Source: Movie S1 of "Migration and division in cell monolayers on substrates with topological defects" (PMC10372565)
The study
The authors grow 3T6 mouse fibroblasts, which are spindle-shaped cells, on fibronectin-coated PDMS carrying micron-scale ridges. The ridges are laid out to impose +1 or −1 topological defects, and the authors combine experiments and simulations to study cell organization, motion and proliferation on these patterns.

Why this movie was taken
It records cell movement around a +1 defect, which is made with circular ridges 1.5 µm tall and spaced 60 µm apart. The ridges themselves are not labelled in this fluorescence view. Nuclei are stained with Hoechst 33342 (blue). Nuclei were tracked with the TrackMate plugin in ImageJ; the magenta circles appear to be its detected nuclei and the multicoloured lines their tracks (the meaning of the line colours is not stated). Single panel, wide-field fluorescence, one image every 6 min for 8 h, kept at 37 °C; the printed clock runs from 00:00:00 to 08:00:00. Scale bar 200 µm.

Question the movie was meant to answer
How do the cells move relative to the centre of the pattern over several hours, and is there any net direction to that movement?

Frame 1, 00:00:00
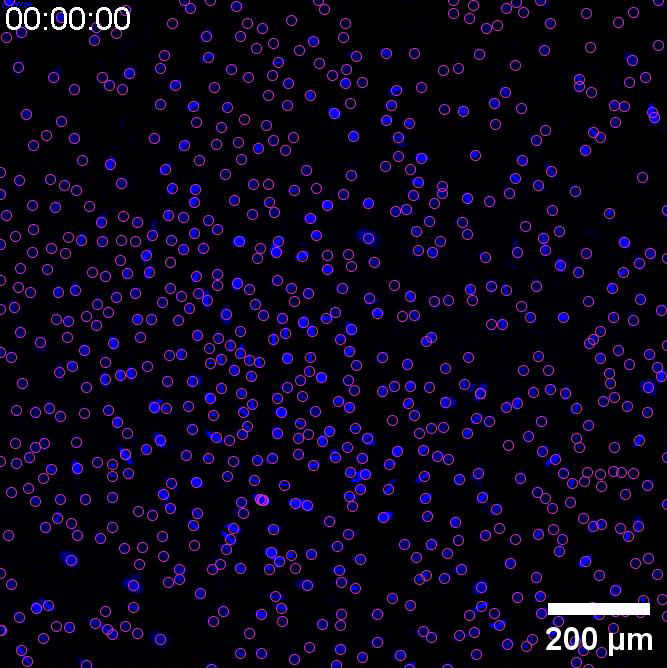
These 3T6 fibroblasts grip the fibronectin through integrin adhesions, pull with actomyosin and crawl mostly along their long axis. Crowded spindle-shaped cells also line up with their neighbours, as rods do in a nematic. Ridges 1.5 µm tall can bias this by contact guidance. Because they sit 60 µm apart, cells between them probably inherit the orientation from neighbours. Circular ridges should therefore favour a ring-like arrangement around a +1 defect, where no single orientation fits at the core. The experiment asks whether cells simply shuttle both ways around the rings, or whether active stresses and crowding also give net movement inward, outward or in one rotational sense.

At time zero the population is already crowded: several hundred Hoechst-stained nuclei fill the field, typically a few tens of micrometres apart. They are denser from the middle toward the left than toward the upper right, so cells may already have gathered unevenly, though seeding could do the same. The brightest nuclei may hold more DNA or more compact chromatin, and close pairs could be recent daughters or chance neighbours; one frame cannot tell. Cell bodies and ridges are unseen, so alignment cannot be judged directly, and no tracks yet reveal motion.

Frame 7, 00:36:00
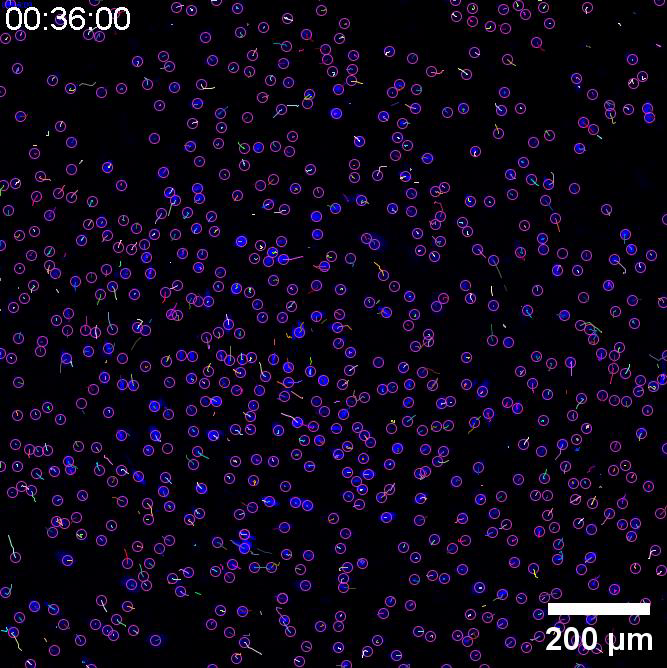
The fibroblasts are crawling, but each largely on its own: over 36 minutes about 70% of nuclei shift by less than 15 µm, while roughly one in twenty travels 30 µm or more, approaching 1 µm/min. That spread probably reflects differences in polarity and adhesion, with some cells holding a leading edge and others stalled or hemmed in by neighbours. A nucleus can also slide inside its cell, so the shortest shifts need not mean migration.

The cells that do travel already follow the rings. Nuclei that moved more than 10 µm went mainly along circles around mid-field, with an alignment of about 0.6 on a scale where 0 is random and 1 is perfectly circular. The ridges, perhaps through cells that had already lined up before recording, therefore set the axis of motion from the start. On the left flank, neighbours move in opposite directions, as expected if contact guidance sets an axis without choosing a heading. No shared rotation or radial drift has emerged, and the uneven density is essentially unchanged. Some tracks end without a nucleus, so lost detections limit this early reading.

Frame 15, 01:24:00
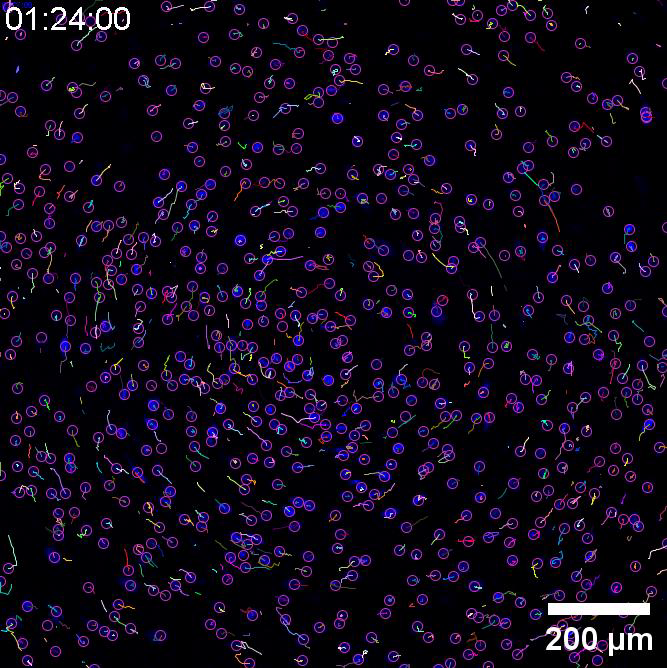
The fibroblasts keep crawling along the rings, and with 48 more minutes of travel the pattern becomes easy to see: about 40% of nuclei now lie 20–50 µm from where they started. Their paths slant one way on the upper left and lower right, the opposite way on the lower left and upper right, and run nearly up–down on the far left flank. That is what circles around a mid-field core would give. The degree of alignment is about the same as in the first half hour, so the cells are not becoming more ordered; the order they began with is being drawn out. It fits contact guidance relayed between neighbouring cell bodies, though the cells' shapes remain unseen.

Headings differ. On the lower left, several neighbours advance toward the lower right, perhaps as a short-lived stream held together by crowding. On the upper left about as many cells travel down as up, so no rotation is shared around the whole pattern. The dozen or so nuclei within 100 µm of the core have gone about as far as cells further out, so nothing yet sets them apart. No net inward or outward drift is apparent, and the denser left and lower left persist.

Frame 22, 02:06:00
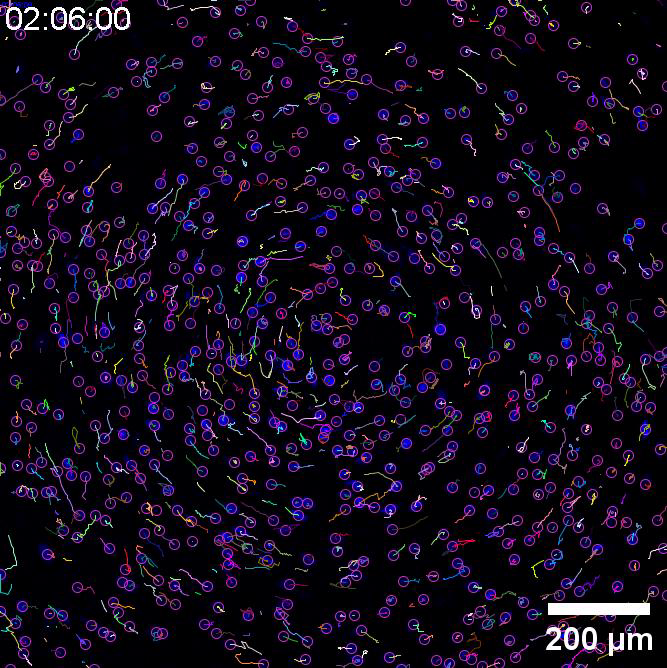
The fibroblasts are persisting along the rings: as paths lengthen, they extend mostly around the core rather than toward or away from it. The longest now reach about 100 µm, more than one ridge spacing. In other cells, aligned surfaces confine adhesion growth and line up actin, so that traction pulls mainly along one axis (PMC5394287). A similar bias probably keeps each leading edge on the ring axis here, with side neighbours hindering turns.

The ring order reaches well inward. On the inner left, some cells move down and then toward the lower right, so their paths curve around the core. The few nuclei within about 60 µm of the core have covered slightly less ground than the rest.

Headings stay evenly split within each region. On the left flank as many cells go clockwise as counterclockwise, and the same holds across the top, so I see counterflow along a shared axis and not regional rotation. The density pattern barely changes, and inward and outward steps cancel.

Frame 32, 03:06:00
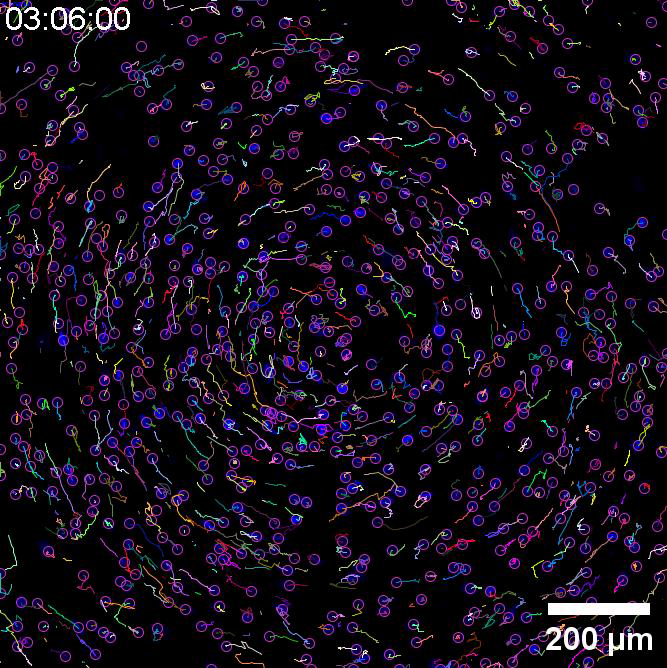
The fibroblasts keep crawling around the core, and their accumulated paths now form an almost closed set of rings, with arcs on the upper right matching those on the left. The alignment of each hour's motion has hardly changed since the start, so contact guidance has held cells on the ring axis for three hours, and the fastest lie 100–140 µm from where they began. One cell above and to the right of the core travels about 70 µm clockwise in this hour. Clockwise movers outnumber the others about two to one in that region, whereas the left and lower left carry both headings, with runs of 50 µm or more each way. Whole-pattern rotation remains unsupported.

Within about 60 µm of the core, nuclei have gone roughly 18 µm in three hours, against about 31 µm elsewhere. That could be because the local axis turns sharply within about a cell length, but only seven or so cells lie there. Several nuclei have bunched below and to the left of the core, possibly because cells coming down the inner left meet slower ones. A small area right of the core looks sparser. Neither change shows a consistent inward or outward movement.

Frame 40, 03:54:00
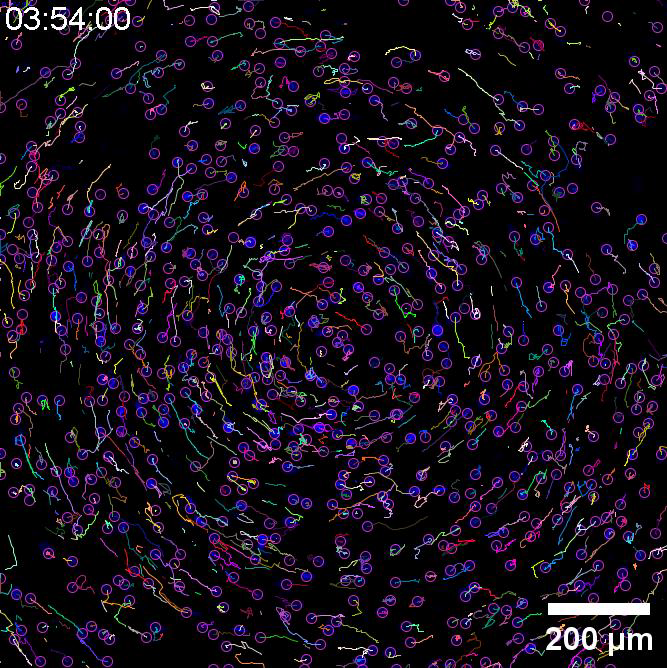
The fibroblasts keep sliding along the rings in both senses, so the ridges and aligned neighbours still set an axis but no shared heading. On the lower left, one cell runs about 45 µm counterclockwise, while others there cover 30–40 µm clockwise. On the upper right, clockwise cells outnumber the rest about two to one, yet another goes roughly 25 µm the opposite way. Such counterflow is expected if each cell's own front–rear polarity picks its heading.

The bunch below and to the left of the core has loosened, its nuclei now spread along the ring. That suggests a passing traffic jam rather than lasting accumulation. Just above and to the right of the core, a cell moves about 27 µm into the edge of the sparse patch. Most of that is clockwise around the core, with about 13 µm outward, so even this close in the ring axis shows. It is the only clear outward step on that side of the core, and no net radial drift is evident.

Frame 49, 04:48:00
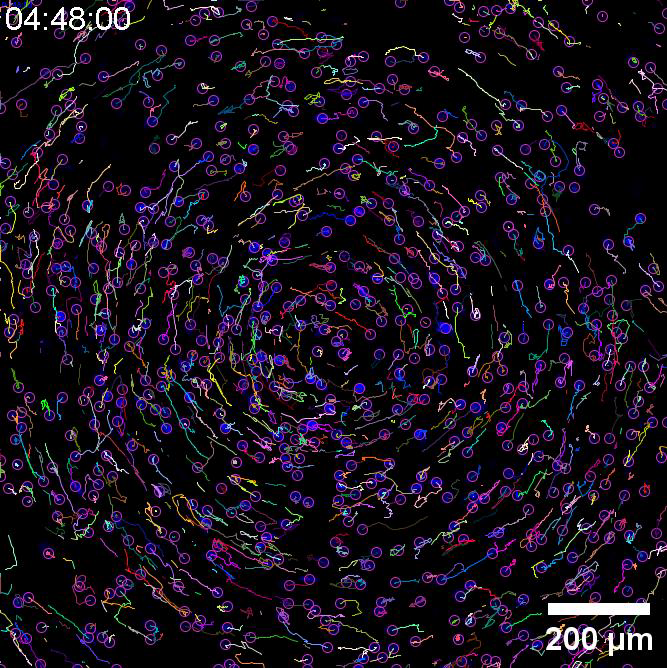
The fibroblasts keep crawling along the rings, with both headings still in use nearly five hours in. On the lower right, one cell advances about 50 µm counterclockwise, while at the far upper right another moves roughly 40 µm clockwise. Each cell thus seems able to keep its own polarity for most of an hour while the ring axis is shared.

Other cells hardly travel. Several of the brightest nuclei, including two close together above the core, shift less than about 10 µm. These could be large, polyploid or late-cell-cycle cells with weaker polarity, but Hoechst brightness alone cannot decide, and I see no unambiguous division.

The crowding is evening out. Within 250 µm of the core, the left and lower side began with about 45 nuclei against 26 on the opposite side; the counts are now nearer 38 and 32. Two-way shuttling along the rings is a likely cause, since it mixes cells around the core without moving them toward it. The core itself holds about 14 nuclei within 100 µm, as at the start, close to the average density of the field. A thin patch further below the core has not filled. There is still no net inward or outward drift.

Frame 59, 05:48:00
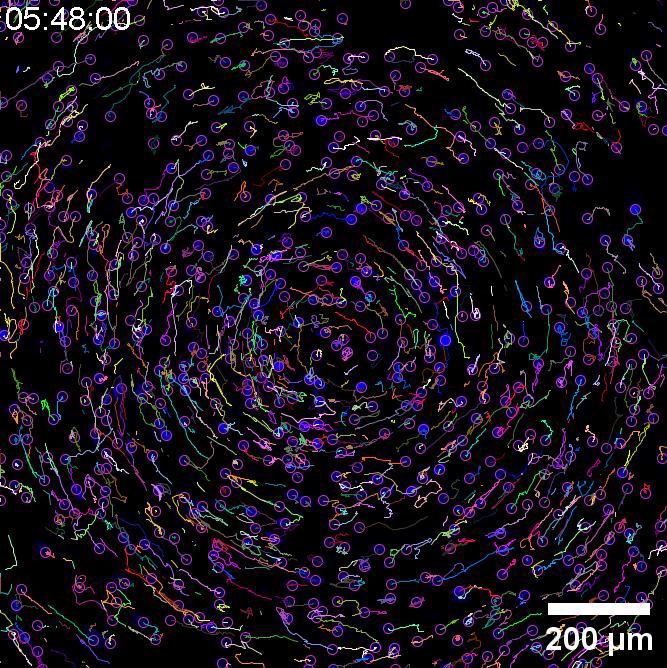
The fibroblasts hold the same ring order, but individual cells move in bouts. The cell with one of the brightest nuclei, right of the core, barely shifts for about half an hour. It then slides roughly 25 µm clockwise along its ring, reaching about 1 µm/min. Probably it rebuilt a leading edge, released its rear adhesions, or had its path cleared by a neighbour. A bright nucleus therefore does not mean a stalled cell, though the two close together above the core again move only a few micrometres.

Headings stay mixed: a cell on the left flank and another on the far right each advance about 20 µm counterclockwise. Across the upper half, however, clockwise movers outnumber the others about two to one in this hour. Neighbours travelling the same way could produce such a lean for a while, and it is not shared by the left flank, so I would not call it rotation of the pattern. Close to the core nuclei mostly jostle, and the nuclei around it remain more evenly spread than at the start. No net radial drift is evident.

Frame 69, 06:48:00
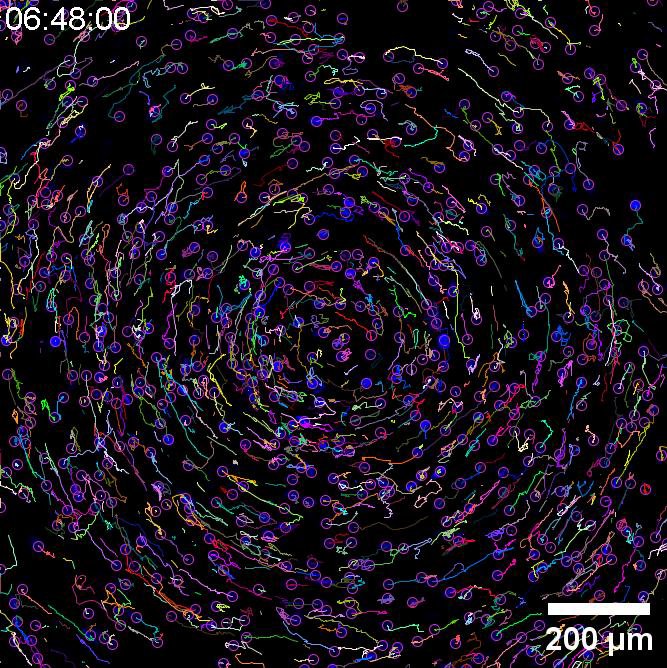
The fibroblasts keep moving in start–stop bouts, and the slow and active cells have partly swapped roles. The bright-nucleus pair above the core, nearly stationary until now, has slid about 15–25 µm, mainly counterclockwise and slightly outward. One covered roughly half its path in the last 12 minutes, at close to 1 µm/min. The bright-nucleus cell right of the core, which had just finished a clockwise run, has hardly moved all hour. Staying put therefore looks like a temporary state, probably while adhesions hold or a leading edge is rebuilt, although a nucleus shifting inside its cell could account for part of the shorter moves.

On the left flank, one bright-nucleus cell continues about 25 µm counterclockwise, while a cell near the top advances roughly 20 µm clockwise, so the rings still carry both headings. The population as a whole is slowing: cells followed throughout averaged about 16 µm/h at first and now manage about 12 µm/h, yet they stay just as closely on the ring axis. The core keeps close to the average density of the field, and no net radial drift or shared rotation is evident.

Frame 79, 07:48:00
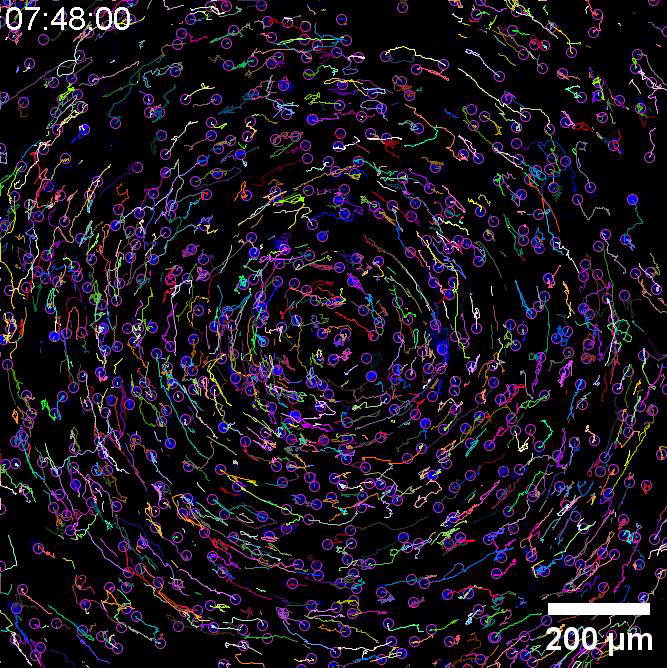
The fibroblasts continue to shuttle along the rings without a shared heading, but they have slowed further. Cells followed throughout now average about 10 µm/h, a third less than in the first hour, and about half cover less than 8 µm in the hour, against a quarter at first. Longer or more frequent pauses could explain this, for instance through stronger adhesion, less free space, or stress from the Hoechst dye and its excitation light; the nuclei alone cannot say which.

Some cells still run. Just below and to the right of the core, one bright-nucleus cell travels about 15 µm, mainly counterclockwise and slightly inward. On the next rings to the right, the cell that had paused last hour creeps about 18 µm clockwise in small steps. Of the pair above the core, the upper one goes roughly 20 µm further counterclockwise while its partner hardly moves. They were therefore probably not travelling as a unit.

The tracks show a strong ring axis with both headings and no net inward or outward drift. If density at the core does change over days, local differences in division are a likelier guess than inflow of cells, but I cannot identify a clear division here.

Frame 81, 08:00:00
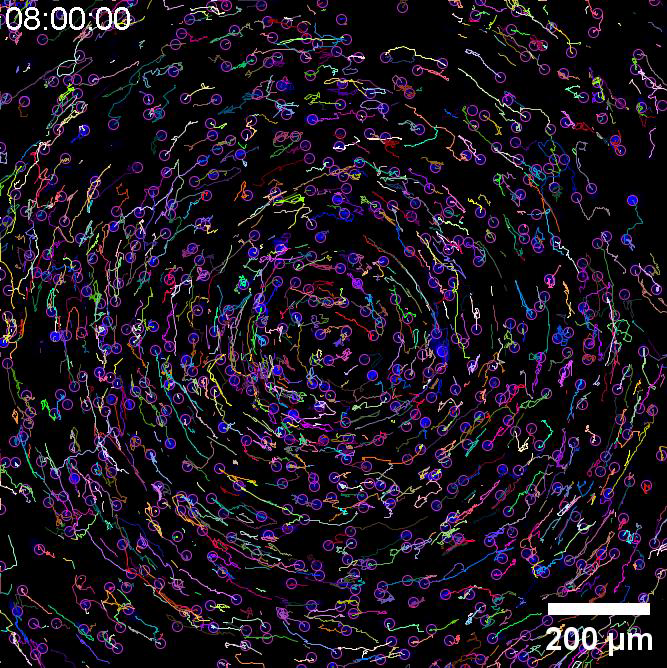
The fibroblasts end the eight hours still crawling along the rings without a common heading, only more slowly than they began. These last 12 minutes add small steps. A bright-nucleus cell just above and to the right of the core slides about 10 µm clockwise, approaching 1 µm/min, and one on the lower left moves roughly 10 µm clockwise. The pair above the core and the bright-nucleus cell below and to its right barely shift.

The accumulated paths form nearly complete rings, so the orientational order outlasts individual runs and pauses. Ridges and aligned neighbours probably set the axis, while each cell's polarity, partly shared with the cell ahead or behind on its ring, chooses the way to travel. Averaged over the tracks, radial drift is zero to within a few tenths of a micrometre per hour, and only about 2% of cells followed for six hours or more end over one ridge spacing nearer to or further from the core. Migration therefore offers no obvious way to pile cells up at this +1 defect on this timescale. Shape- or crowding-dependent division is a plausible alternative that these frames do not test: the number of nuclei stays roughly constant and I find no clear division.

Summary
Each 3T6 fibroblast probably crawls by pulling with actomyosin on fibronectin adhesions, while the ridges and aligned neighbours set its axis. At 00:00 the cells were already crowded, more densely to the left and lower left of the core. By 00:36 most had moved less than 15 µm, but those that moved further already followed the rings. That alignment stayed nearly constant; as paths accumulated, individual runs reached 100 µm by 02:06 and the rings looked almost closed by 03:06. Headings stayed mixed throughout, with clockwise and counterclockwise cells in every sector and passing regional biases, such as a clockwise one in the upper half before 05:48. Runs at up to about 1 µm/min alternated with pauses. A bunch below and left of the core loosened by 03:54, and by 04:48 the crowding around the core had largely evened out. Cells slowed, from about 16 µm/h in the first hour to 10 µm/h in the last. The number of nuclei stayed roughly constant and I identified no clear division.

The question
The fibroblasts move mainly around the centre, in both senses, with no net movement toward or away from it. Over six hours, typical displacement was about 60 µm along the rings and 22 µm across them. Averaged over all tracks, radial drift was 0.0 ± 0.1 µm/h, and it was also indistinguishable from zero near the core, though fewer cells lie there. About 2% of cells followed for at least six hours ended more than one ridge spacing nearer or further. Cells leaned slightly clockwise overall, by about 0.6 µm/h, but neighbours are not independent, so this one pattern does not establish rotation. Some cells were lost where tracks overlap. Repeating the averages over several patterns would settle the rotation.

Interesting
1. Cells pause and run, and pausing grows. One with a bright nucleus, right of the core, paused, slid about 25 µm by 05:48, then hardly moved until 06:48. Of cells that ran more than 15 µm in an hour, over half kept the same heading in the next, about a third paused and about one in eight reversed. I am confident of the bouts and the slowing, not the cause: crowding, adhesion, or stress from dye and light. Hoechst can also slow proliferation at low doses in other cells (PMC11468280), so the missing divisions may not be natural. Unstained cells in phase contrast would test both.

2. Neighbours share an axis more than a heading. Cells 30–50 µm apart on the same ring moved the same way about 65% of the time, while cells side by side across rings agreed only about half the time. Short trains may form along rings, perhaps because a cell follows the space left by the one ahead. I am fairly sure of the correlation, less so of the cause. Imaging cell outlines and contacts would test it.

3. The core is not visibly special. It held about 14 nuclei within 100 µm throughout, near the field average, and motion there still followed the rings. Only the innermost cells, within about 60 µm, travelled somewhat less, and they are too few to be sure. Measuring cell shape and persistence against radius over many patterns would show whether order truly weakens at the centre.

